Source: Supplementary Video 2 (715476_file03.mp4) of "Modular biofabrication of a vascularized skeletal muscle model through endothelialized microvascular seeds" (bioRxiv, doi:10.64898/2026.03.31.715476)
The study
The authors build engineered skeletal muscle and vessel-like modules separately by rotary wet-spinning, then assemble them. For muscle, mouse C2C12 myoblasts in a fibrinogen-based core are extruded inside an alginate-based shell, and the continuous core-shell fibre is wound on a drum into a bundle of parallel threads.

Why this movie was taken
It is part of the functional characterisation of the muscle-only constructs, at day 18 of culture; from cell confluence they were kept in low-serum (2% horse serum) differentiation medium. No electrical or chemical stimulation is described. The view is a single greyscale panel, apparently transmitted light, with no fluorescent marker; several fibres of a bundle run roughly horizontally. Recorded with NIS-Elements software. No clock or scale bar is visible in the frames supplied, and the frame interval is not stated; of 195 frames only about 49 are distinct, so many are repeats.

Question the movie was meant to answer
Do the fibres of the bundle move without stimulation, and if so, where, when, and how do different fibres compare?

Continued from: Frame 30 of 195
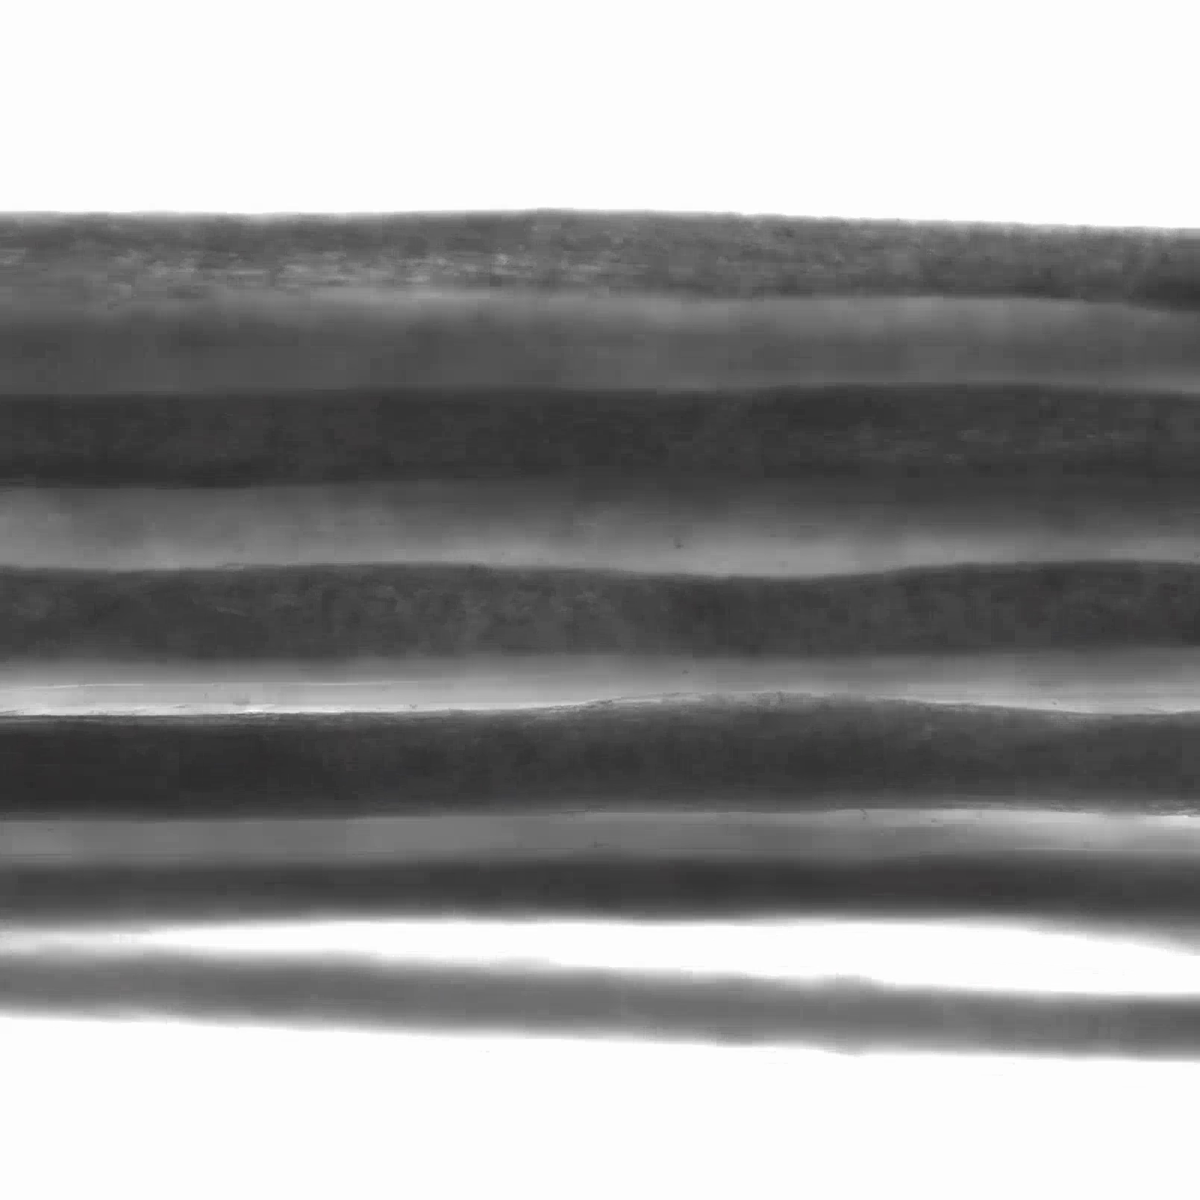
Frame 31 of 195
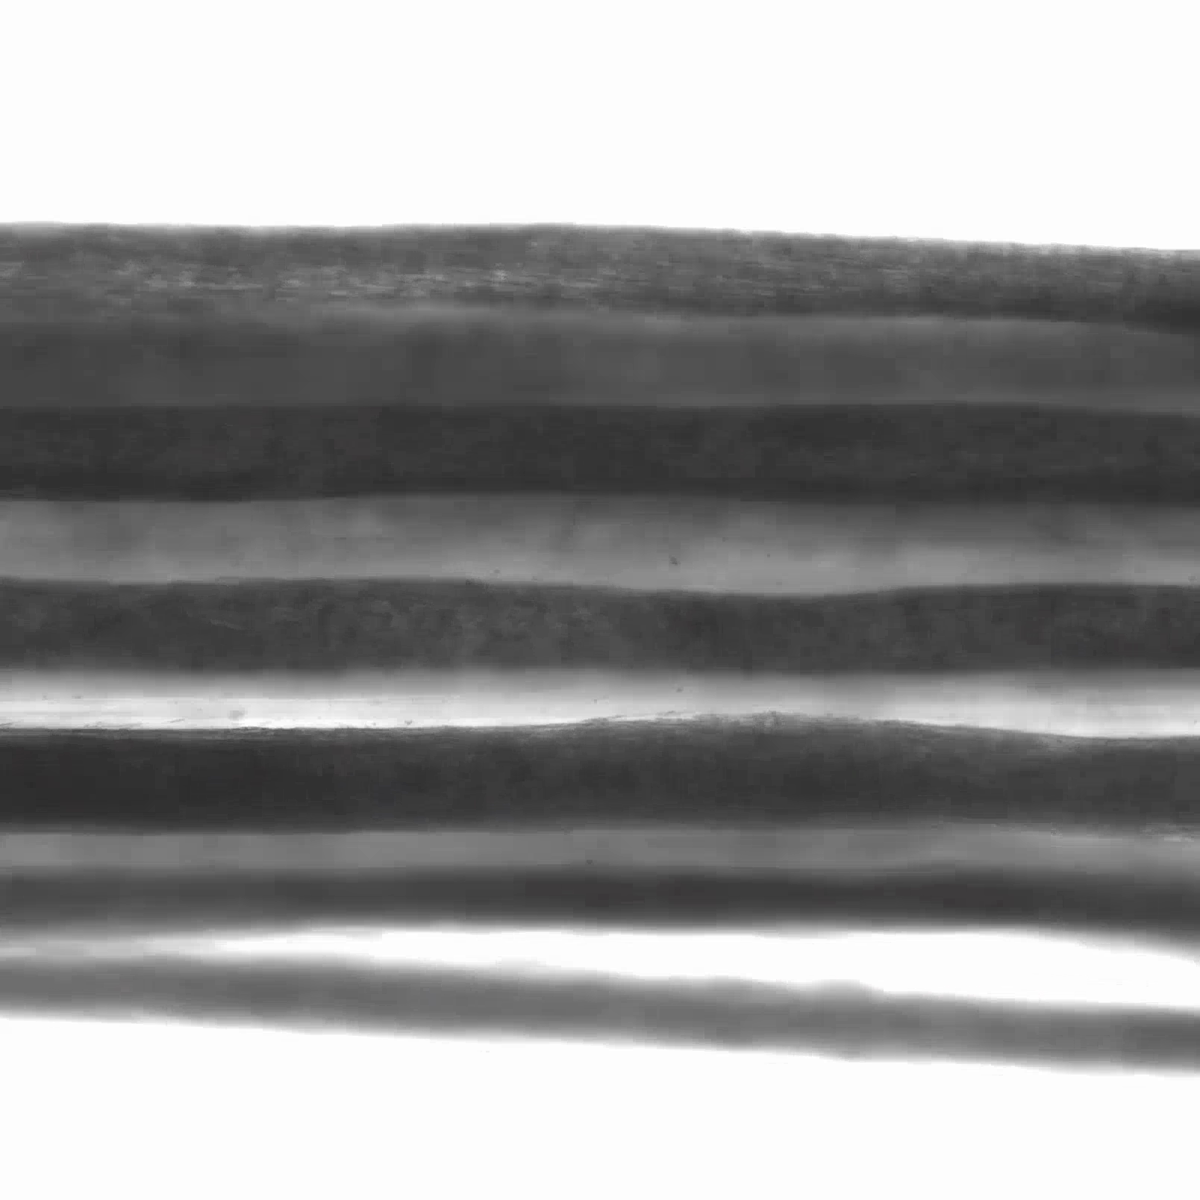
The bundle relaxes from its third twitch in one step, again with no sustained contracture, as expected if myosin lets go once calcium is recaptured and the matrix and anchorage recoil. The upper four threads swing back about twice as far at the mobile right end as at the left. The fifth moves roughly half as far as the fourth there, so the space between them closes and dims, while the sixth again pivots about its nearly fixed left end. The return is most complete in the topmost thread and least in the lower pair, which keeps nearly half its rise, so the lower threads again trail.

Small landmarks on the threads and specks in the paler bands also slide leftward, away from the mobile end, by about a quarter of the sideways swing on the fourth thread and much less on the topmost. A slide that grows down the bundle is what turning about a restraint beyond the left edge would give, so it need not mean that this stretch was pulled lengthwise, and it shows no local lengthening.

The fourth thread's upper edge sharpens while its lower edge blurs, which fits it rolling or tilting back. The active thread is still unidentified.

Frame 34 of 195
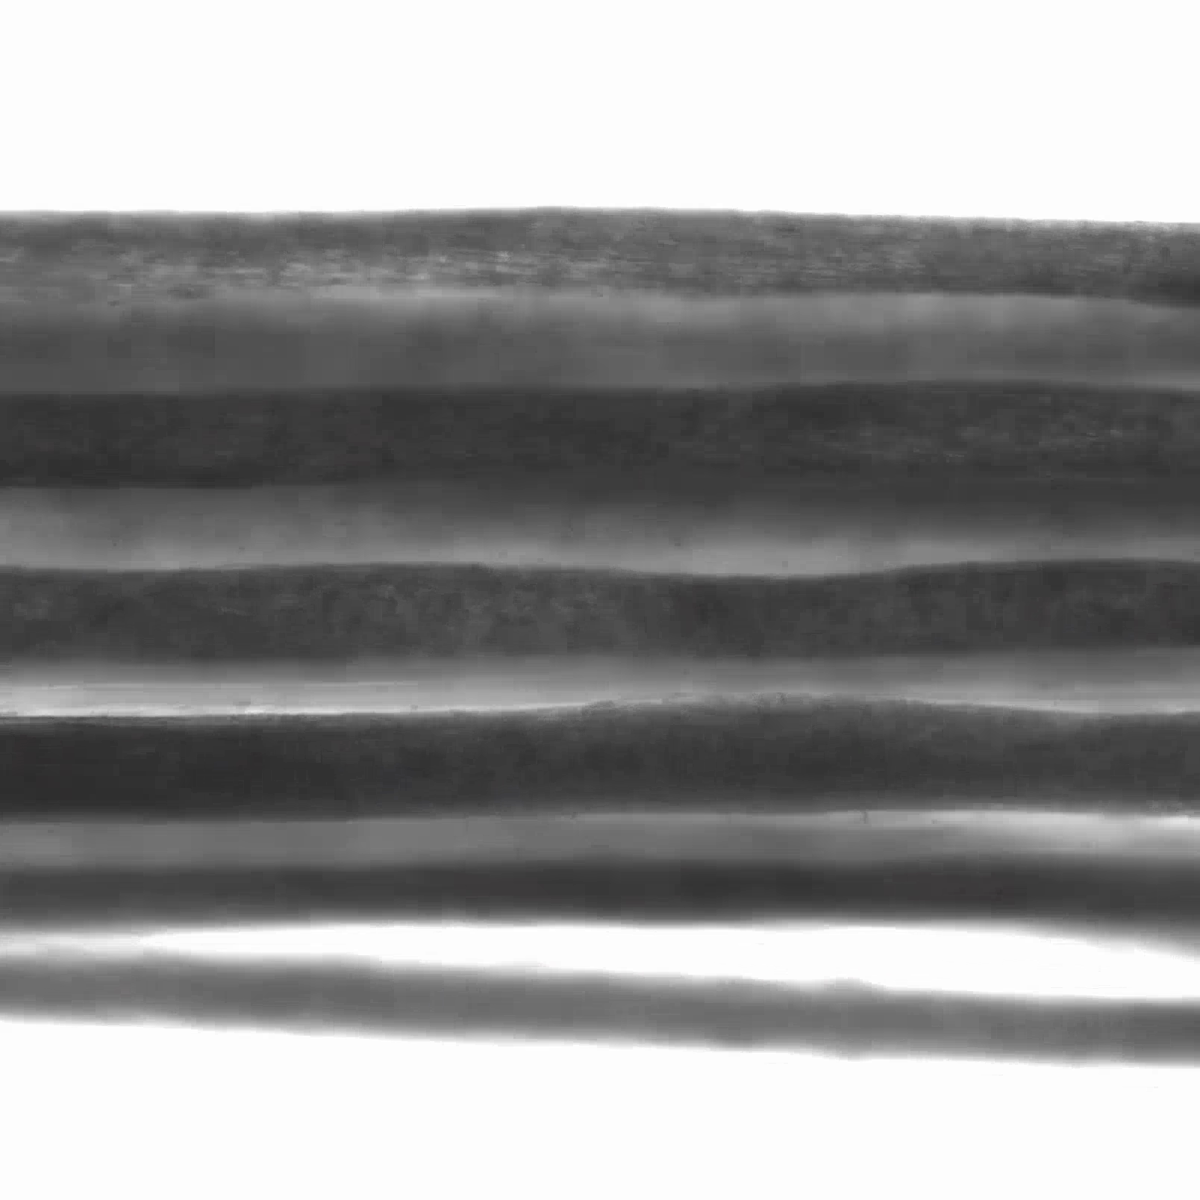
The bundle twitches a fourth time, and the cycle keeps its shape: a quick recoil, two frames in which the threads settle a little further, as a stretched gel does once cross-bridges have let go, and then an upward jerk of all threads in one step. The second, third and fourth jerks are each four frames apart, which hints at one pacing source, such as a group of myotubes that depolarises, recovers and fires again. The frame interval is unknown, so this gives regularity but not a rate.

The fourth thread's crest shifts toward the right, the reverse of its slide during relaxation, as a bundle turning about a restraint beyond the left edge would do.

At the right, the fifth thread moves about half as far as the fourth, and the sixth farther than the fifth, so coupling stays uneven. The lower pair has risen less than in the previous two twitches while the topmost has risen slightly more, so this view may catch the pull before it has fully reached the lower threads. Fine texture sharpens in the second thread while its lower edge blurs, so it probably also rolls or shifts in depth. Which thread is active remains unclear.

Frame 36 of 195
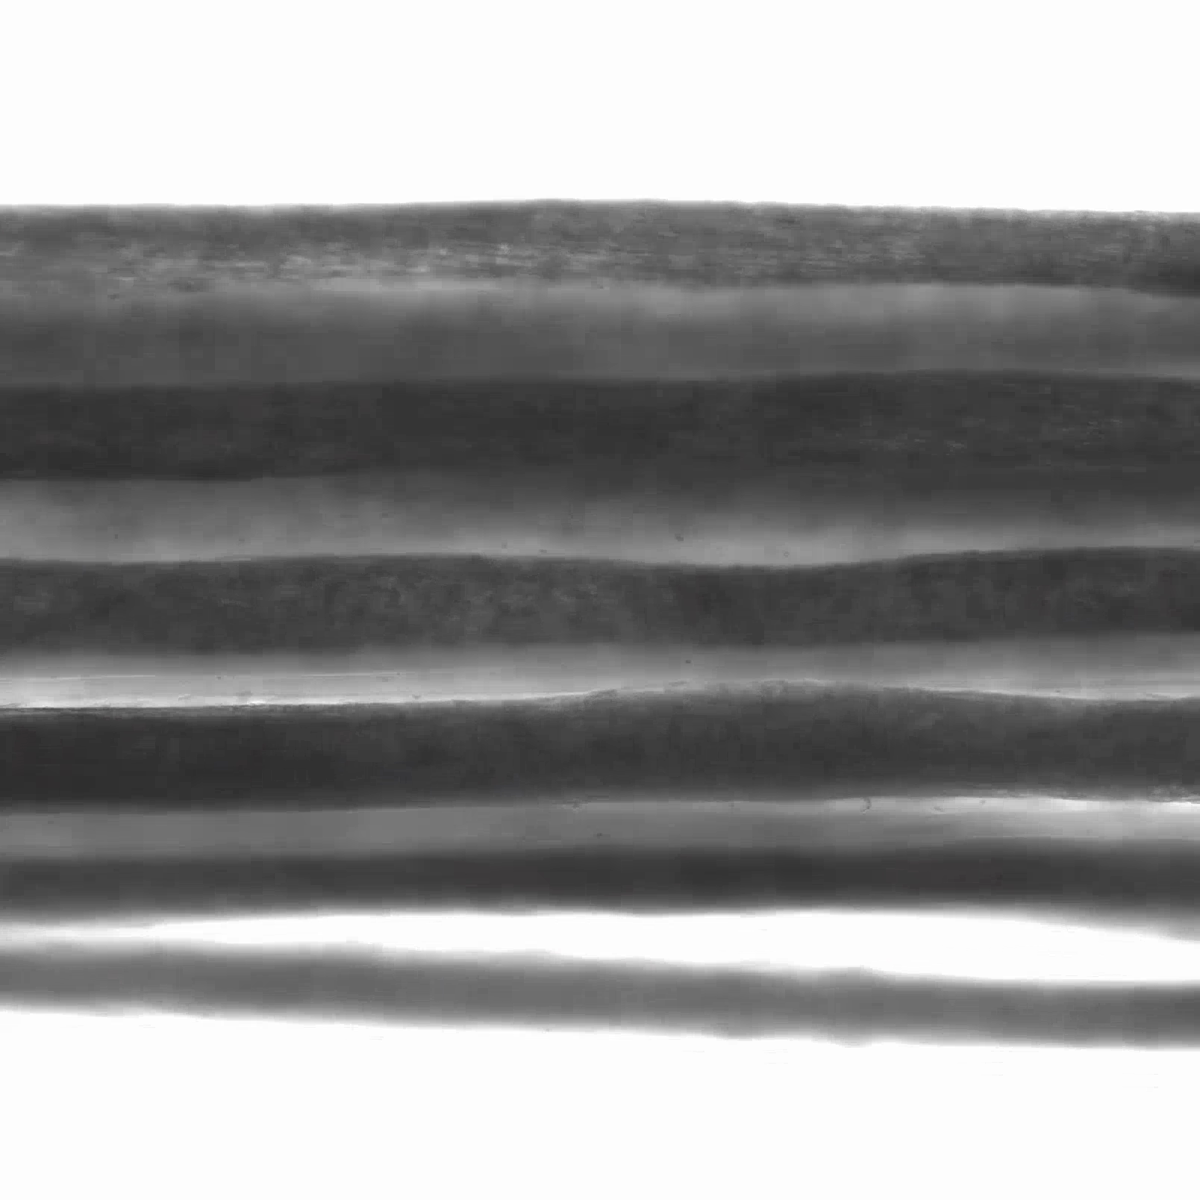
The bundle does not relax after its fourth jerk as it did after the second and third. Instead, all the threads are carried further the same way, by a larger step and then a smaller one, until the upper four stand about 40 to 60 per cent beyond the displacements seen at the earlier twitches. Probably force is renewed before the first twitch has decayed, as when closely spaced calcium releases summate in skeletal muscle, or a second group of myotubes has joined in.

The balance between threads also changes. The lower two now move at least as far as the upper ones in this interval. The space between the fourth and fifth stays open and bright, because that late gain only matches the fourth's and does not close their earlier difference. They may be contracting themselves or following late through loose coupling, as their lag in the first relaxation would suggest. The sixth also moves clearly at its left end, so that end is less restrained than earlier notes suggested.

Landmarks on the fourth thread slip only slightly rightward, so no local shortening is resolved. This broader motion makes a shared displacement by medium or mount harder to exclude, although unequal travel still argues against pure stage drift.

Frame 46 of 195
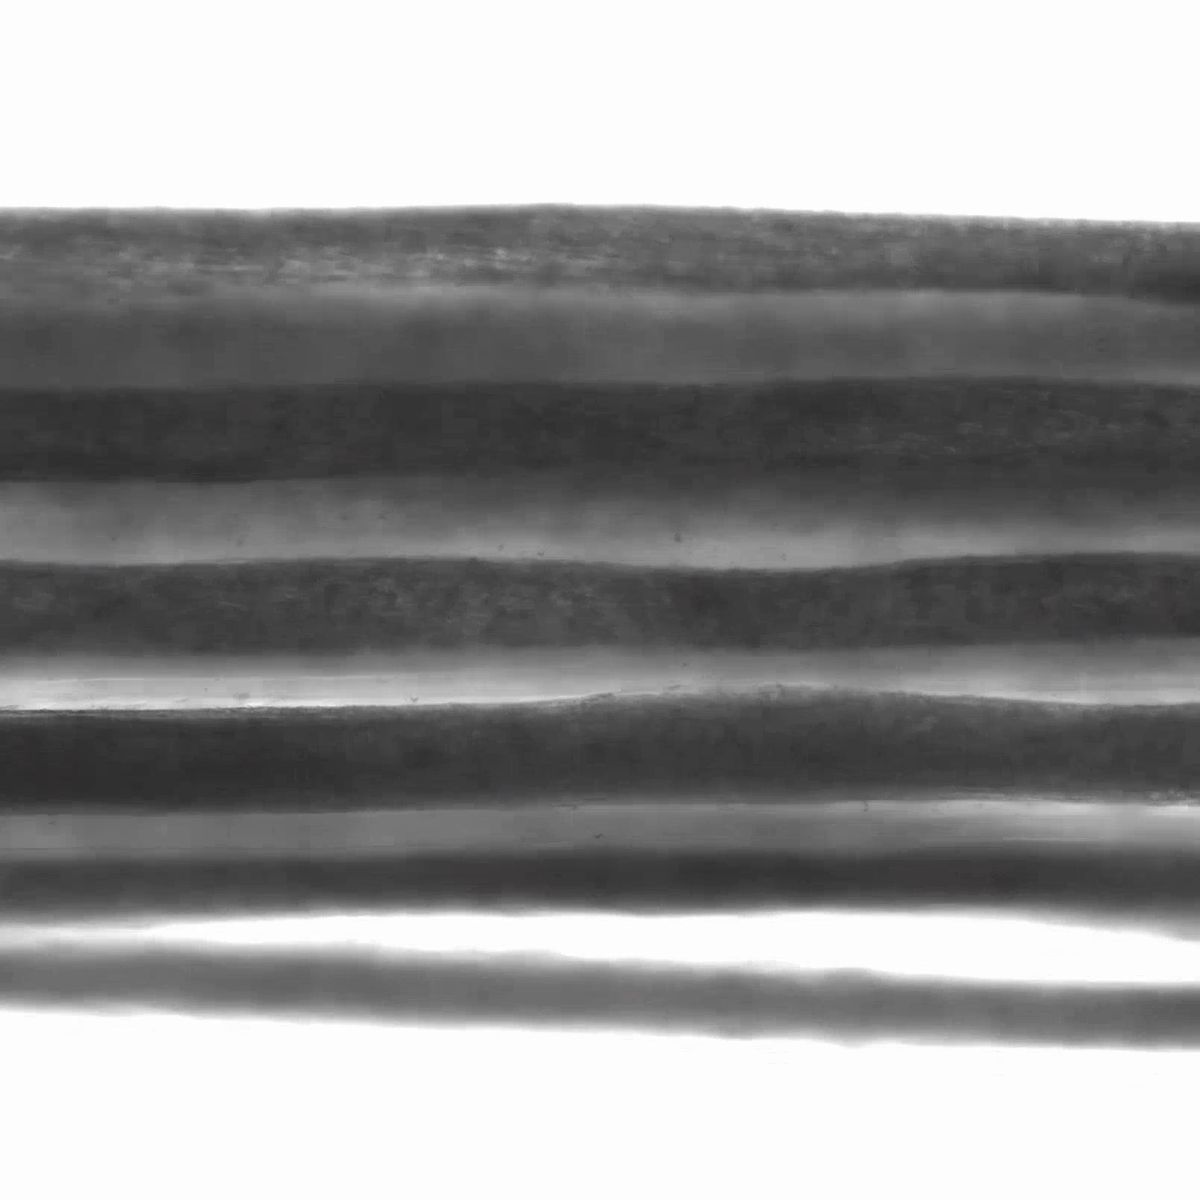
The bundle holds the renewed contraction instead of releasing it: for ten frames every thread stays far above rest, so force is sustained much longer than in any earlier twitch. The raised position first holds, then dips, by about a fifth in the upper threads and about 30 per cent in the fifth, and climbs back over the next three frames to its highest point. This incomplete fall and recovery is what partly fused contractions look like in skeletal muscle, when each new calcium release arrives before the last has been cleared. Myotubes firing in a burst, or several groups overlapping, would both fit; a sustained shift of mount or medium is a weaker alternative, because the threads change by unequal amounts.

After another hold, release begins at the last frame, again led by the topmost thread: its right end drops by about a fifth, the third and fourth less, while the fifth and sixth stay almost in place. This is the same order as in the first relaxation, so force or coupling still differs between the two groups. Specks in the pale bands slip slightly leftward as the upper threads turn back.

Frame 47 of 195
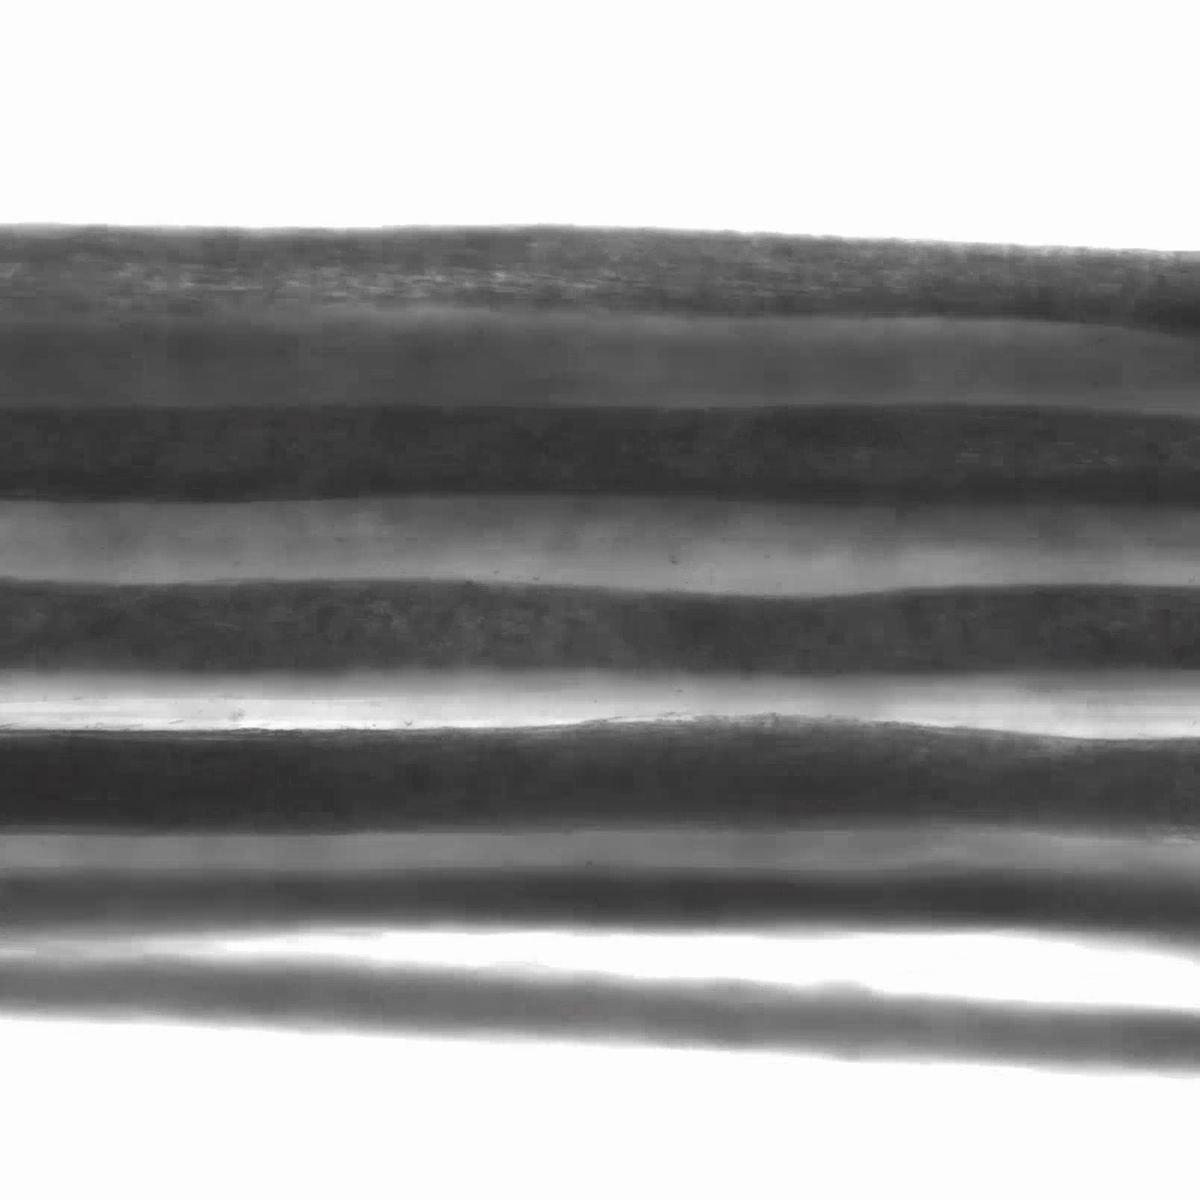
The bundle completes the relaxation that had only begun in the upper threads: after the long, renewed contraction all six swing back in one step, close to rest. So quick a return after so long a hold fits myosin releasing actin as soon as activation stops, with the stretched matrix and anchorage recoiling. The upper four again travel farther at the right end, by nearly twice as much in the topmost and fourth threads.

The fifth and sixth, nearly still a step earlier, now follow. The fifth moves about two thirds as far as the fourth at the right, so the space between them narrows and dims, while the sixth swings nearly three times as far at its right end as at its left. Late passive following explains this more simply than separate firing.

Specks and the fourth thread's crest slip leftward, more lower in the bundle than near the top, as expected if the threads turn about an anchorage beyond the left edge. The fourth's lower edge blurs again, suggesting rolling or movement in depth.

